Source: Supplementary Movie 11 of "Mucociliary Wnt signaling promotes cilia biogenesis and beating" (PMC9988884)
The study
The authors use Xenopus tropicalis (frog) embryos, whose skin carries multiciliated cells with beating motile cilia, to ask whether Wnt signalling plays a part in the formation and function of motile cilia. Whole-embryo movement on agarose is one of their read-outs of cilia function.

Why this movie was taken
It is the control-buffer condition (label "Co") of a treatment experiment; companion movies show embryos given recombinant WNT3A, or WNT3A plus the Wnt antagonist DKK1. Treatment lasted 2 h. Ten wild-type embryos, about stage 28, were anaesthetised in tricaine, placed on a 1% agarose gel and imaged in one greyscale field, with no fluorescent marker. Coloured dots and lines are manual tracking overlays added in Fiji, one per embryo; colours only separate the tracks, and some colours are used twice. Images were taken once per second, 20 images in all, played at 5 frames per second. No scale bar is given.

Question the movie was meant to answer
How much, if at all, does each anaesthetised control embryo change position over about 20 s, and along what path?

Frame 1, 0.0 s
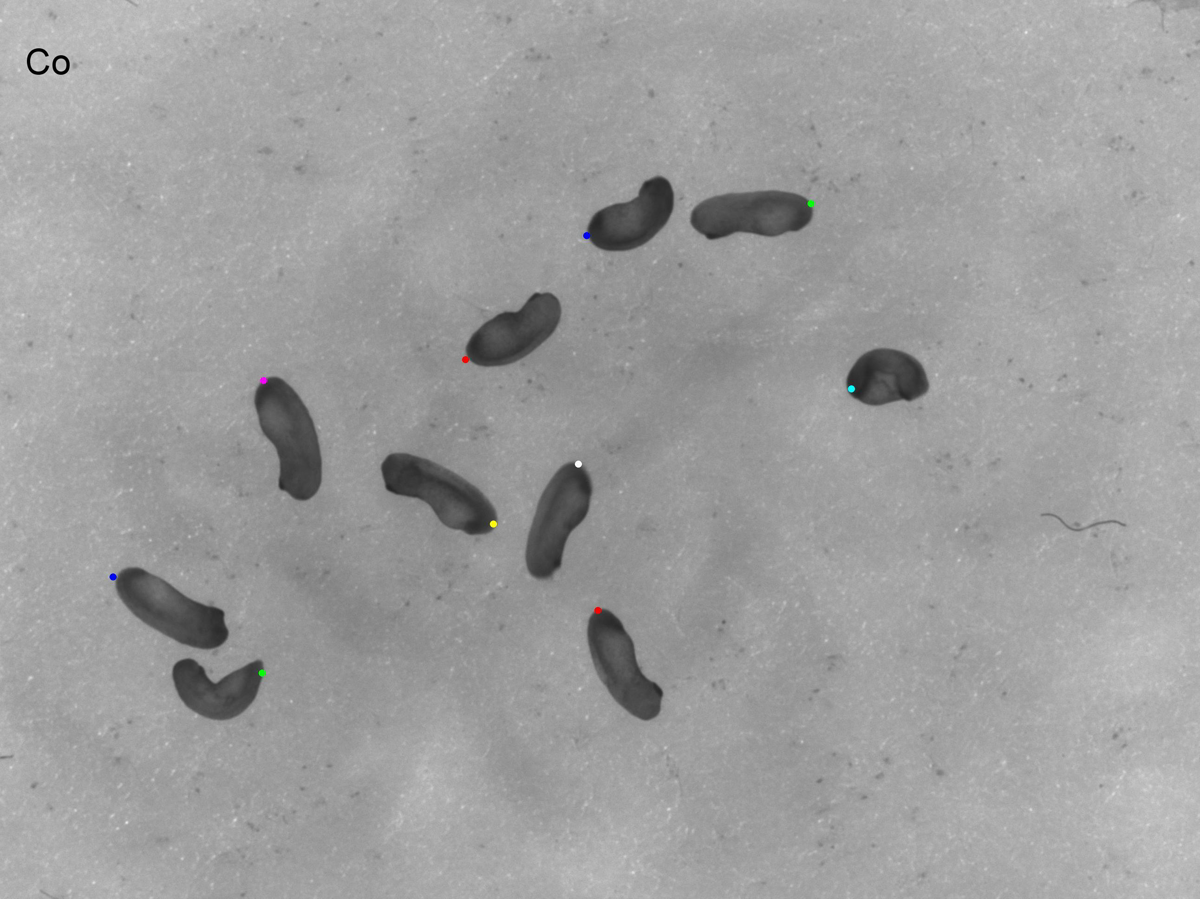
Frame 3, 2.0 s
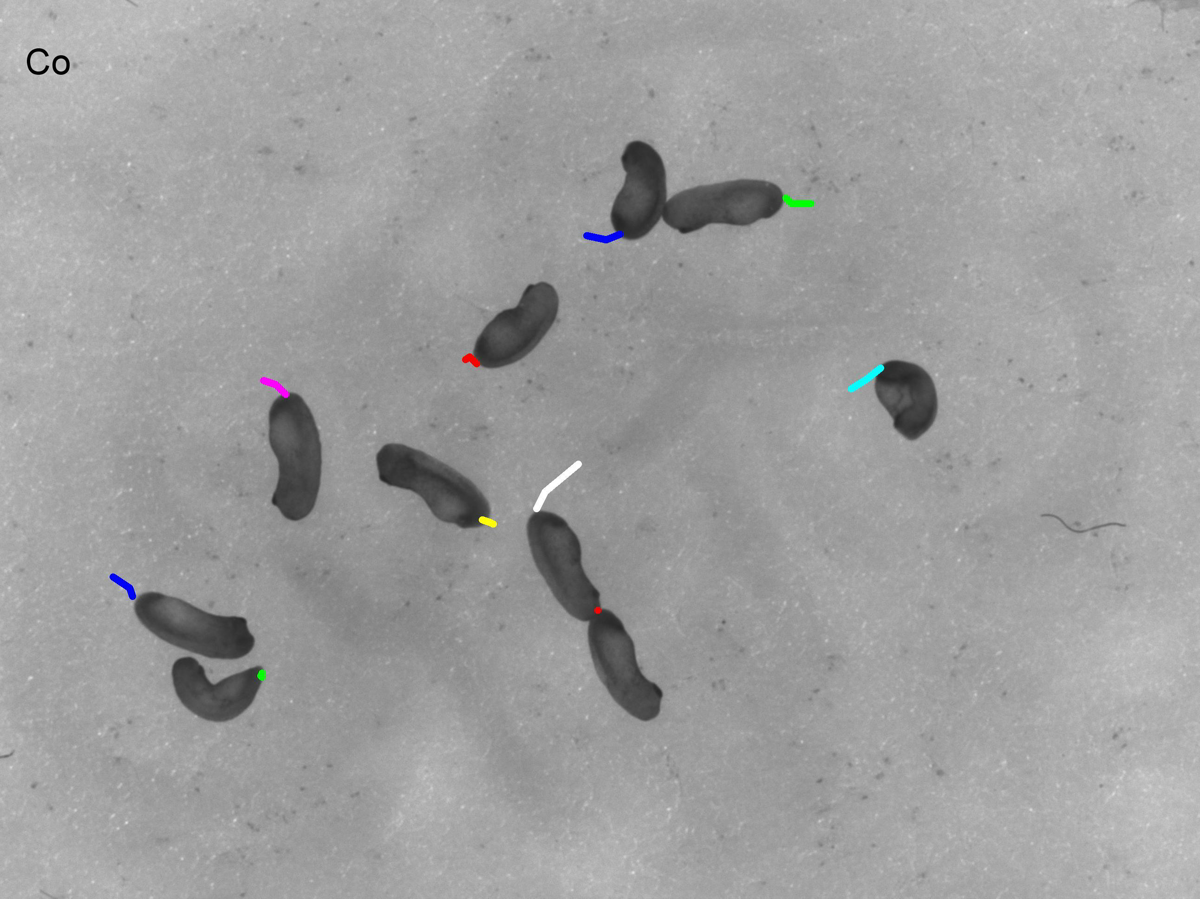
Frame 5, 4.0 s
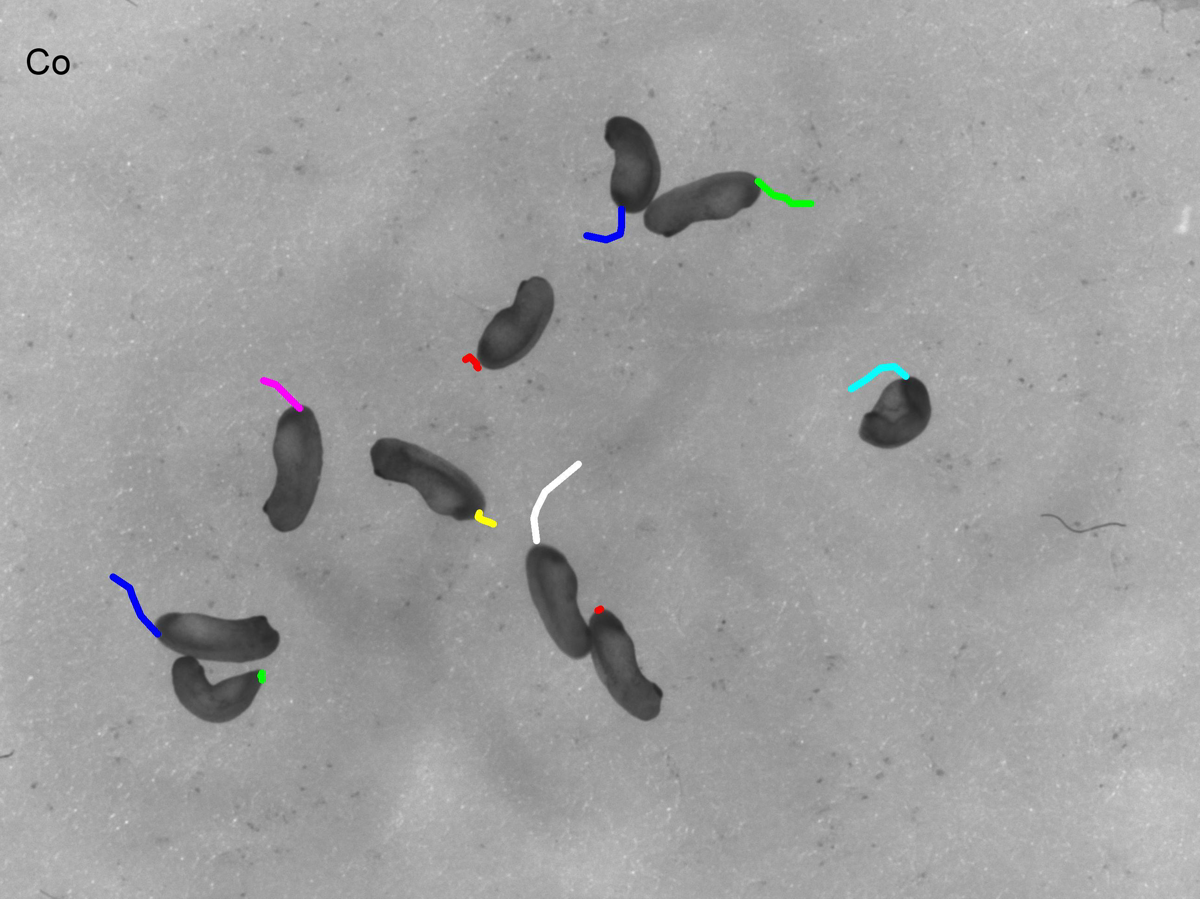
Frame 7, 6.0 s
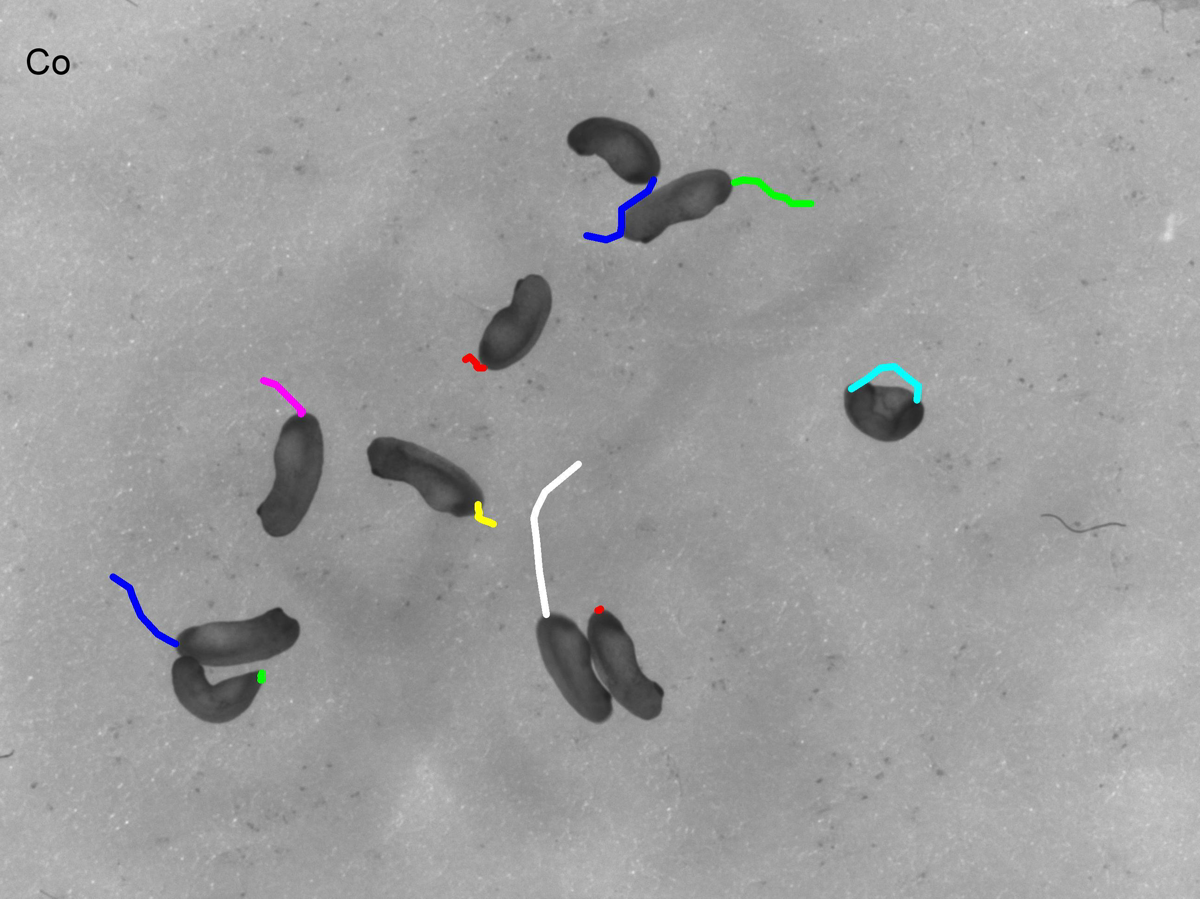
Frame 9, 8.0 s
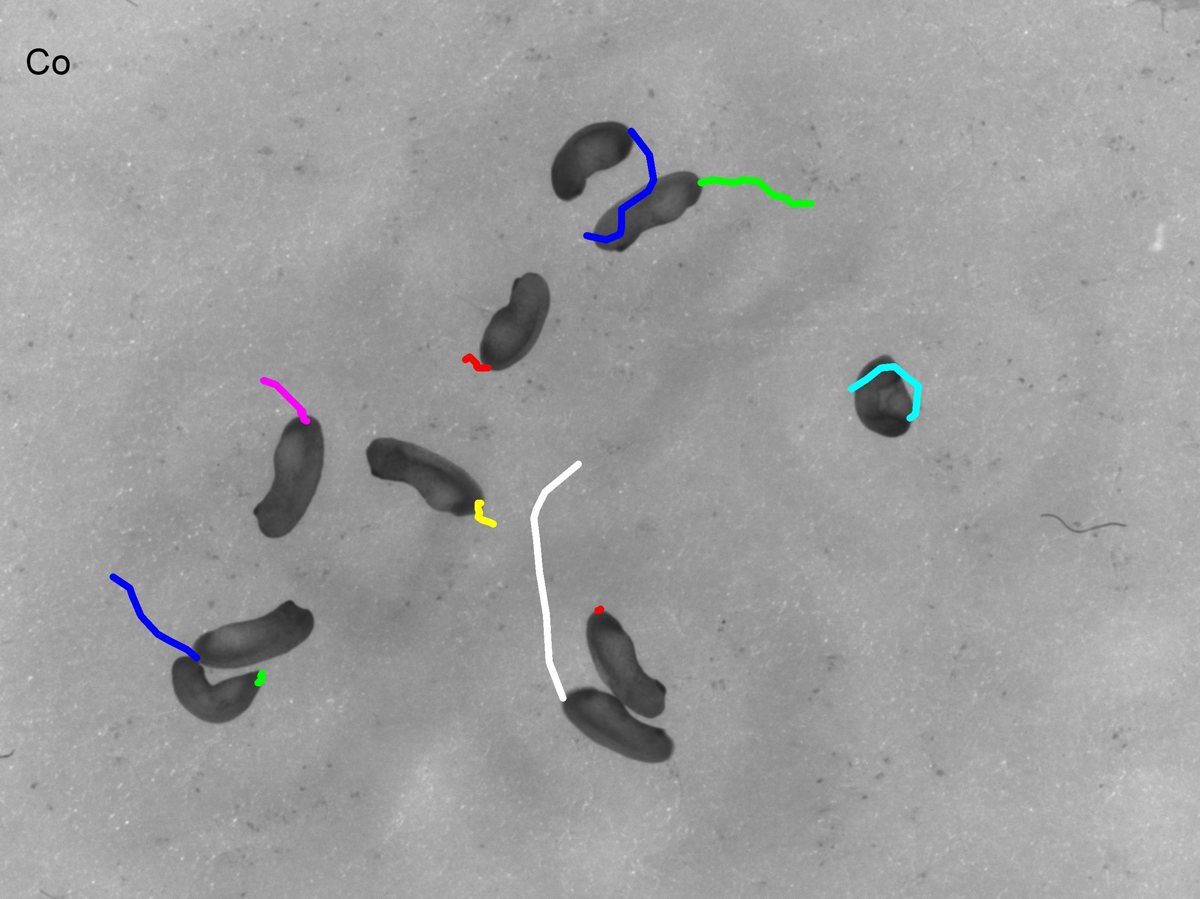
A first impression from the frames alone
Turning is toward the cement-gland (belly) side whatever the lying direction. Seen: some embryos turn one way and others the opposite way, yet each turns toward the side bearing the gland bump, which is also the concave side. A shared current does not readily give body-referenced turning. Inference: either body curvature gives torque, or cilia on the back push harder than those on the belly, or the flank on the gel has uneven drag. A back-belly thrust difference would be a measurable property of the ciliated skin.

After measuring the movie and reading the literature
Young gliding frog embryos veer toward their belly
In three movies of anaesthetised young frog embryos gliding on their skin cilia, all 26 of 30 embryos that clearly turned did so toward the belly, clockwise or anticlockwise depending on how they lay; older embryos did so in only 8 of 10 cases, and the cause was not tested.

Frog tailbud embryos glide head-first on their skin cilia. The first reader saw that turning control embryos turn toward the gland-bearing, concave belly side. What cannot be tested here comes first: no embryo was flipped or straightened and no flow was mapped, so cause remains inference.

I followed all ten embryos as rigid bodies and scored belly side by eye, not blind, in head-right crops. Seven clearly turned, by 32 to 337 degrees, all toward the belly, two clockwise and five anticlockwise on screen; three moved too little to count. The background did not drift. The observation is confirmed.

It repeats in the two stage-28 companions: WNT3A 10 of 10 and WNT3A+DKK1 9 of 9 clear turners, giving 26 of 26 (p=3e-8). All 14 that started clear of neighbours obey, though some touched later. Opposite screen directions in one field, sorted by belly side, argue against a shared current. ccny/l1 morphants hardly moved and set the noise level.

The rule is not shown for older embryos: 8 of 10 clear turners, p=0.11. One control turned away from its belly while pressed against another embryo. One ccny/l1 morphant given okadaic acid, bent toward its back, turned 179 degrees toward its back, starting before contact. That is the outcome the first reader named as refuting a general belly rule, in a single treated embryo.

Why belly-ward? At stage 28 belly and concave side coincide, so bend and belly cannot be separated. The back-bent back-turner favours bend. But older turners follow the concave side in only 5 of 10, five nearly straight controls still turned belly-ward, and bend predicts the amount poorly (rho 0.36; among gliders p=0.15). Among 20 stage-28 gliders the fit keeps a belly-ward intercept whose interval barely clears zero. Turning grows with distance at stage 28 (rho 0.88) but not in older embryos (0.11). I lean to bend plus a second bias, with back thrust and flank drag undecided.

The source text passages I read discuss speed only. Its figures draw the pattern without comment: Fig. 4d aligns embryos belly down with belly-side tracks, and Fig. 2b includes the back-side arc. Supplementary Fig. 1b,c was not seen (text extraction failed). Searches found no statement of the rule, but old descriptive work was out of reach. Circling of asymmetric self-propelled bodies is an expected kind. Robust at stage 28, already drawn in print, mechanism open. Next test: flip one embryo and map beads along back and belly.

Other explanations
1. Shared current, tilt or drift. Against: both screen directions in one field, sorted by belly side, 26/26; drift 0.1 px or less in the main movie. The still morphants do not exclude a current made by the cilia themselves. 0.02 as cause of the rule.
2. Contact or local flow from neighbours. For: Co Mo embryo 1 turned away from its belly (-43 deg) while its head pressed on another embryo, and the back-turner later touched a neighbour. Against: 14/14 that started clear obey. It alters single tracks; 0.04 as cause.
3. Bend geometry alone. For: 26/26 at stage 28 and the one back-bent back-turner. Against: 5/10 in older embryos, straight embryos turning, weak correlation. 0.35.
4. Cilia on the back push harder than on the belly (first reader's reading). Fits turning of straight embryos; against: the back-turner. No measurement of cilia or flow. 0.25 as main cause.
5. Uneven drag or tilt of the yolky flank on the gel. Fits the same data; not testable from above. 0.3.
6. Muscle movement. Against: tricaine, and embryos that woke were excluded. 0.02.
Rivals 3, 4 and 5 are not decided by these movies.

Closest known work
PMC9988884 (source; passages read, figures viewed) is the nearest: same embryos, belly-side curved tracks drawn, speed alone analysed. Left as new: the explicit count of turning direction against belly side, and the exceptions. PMC8233316 (opened in passages): Xenopus epidermal beat and bead flow; no gliding or turning direction in the passages returned. PMC8479359 (title and abstract opening only): L-shaped versus spherical self-propelled particles; shape affects steering, not embryos. PMC6168554, PMC12155070, PMC11208920 (not opened): Xenopus multiciliated cell function. Older amphibian ciliary locomotion work (Assheton, Twitty) is recalled from memory, unchecked, and may already describe circling.

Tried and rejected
Shared current and drift as the cause of the rule rejected. Contact as general cause rejected for embryos starting clear (14/14). A belly rule for all stages rejected: 8/10 in older embryos, p=0.11. Bend as sole predictor not supported. Turn scaling with glide fails in older embryos (rho 0.11). Phase correlation gave large shifts in two older movies, where embryos or lack of structure may dominate the strip; drift there is therefore not independently excluded. A check printed nothing and was rerun. Left out: two bad watershed fragments and two embryos with ambiguous belly side. Seven searches found no statement of the rule. Tests that could not be run: flip, straighten, bead map, second blind scorer.

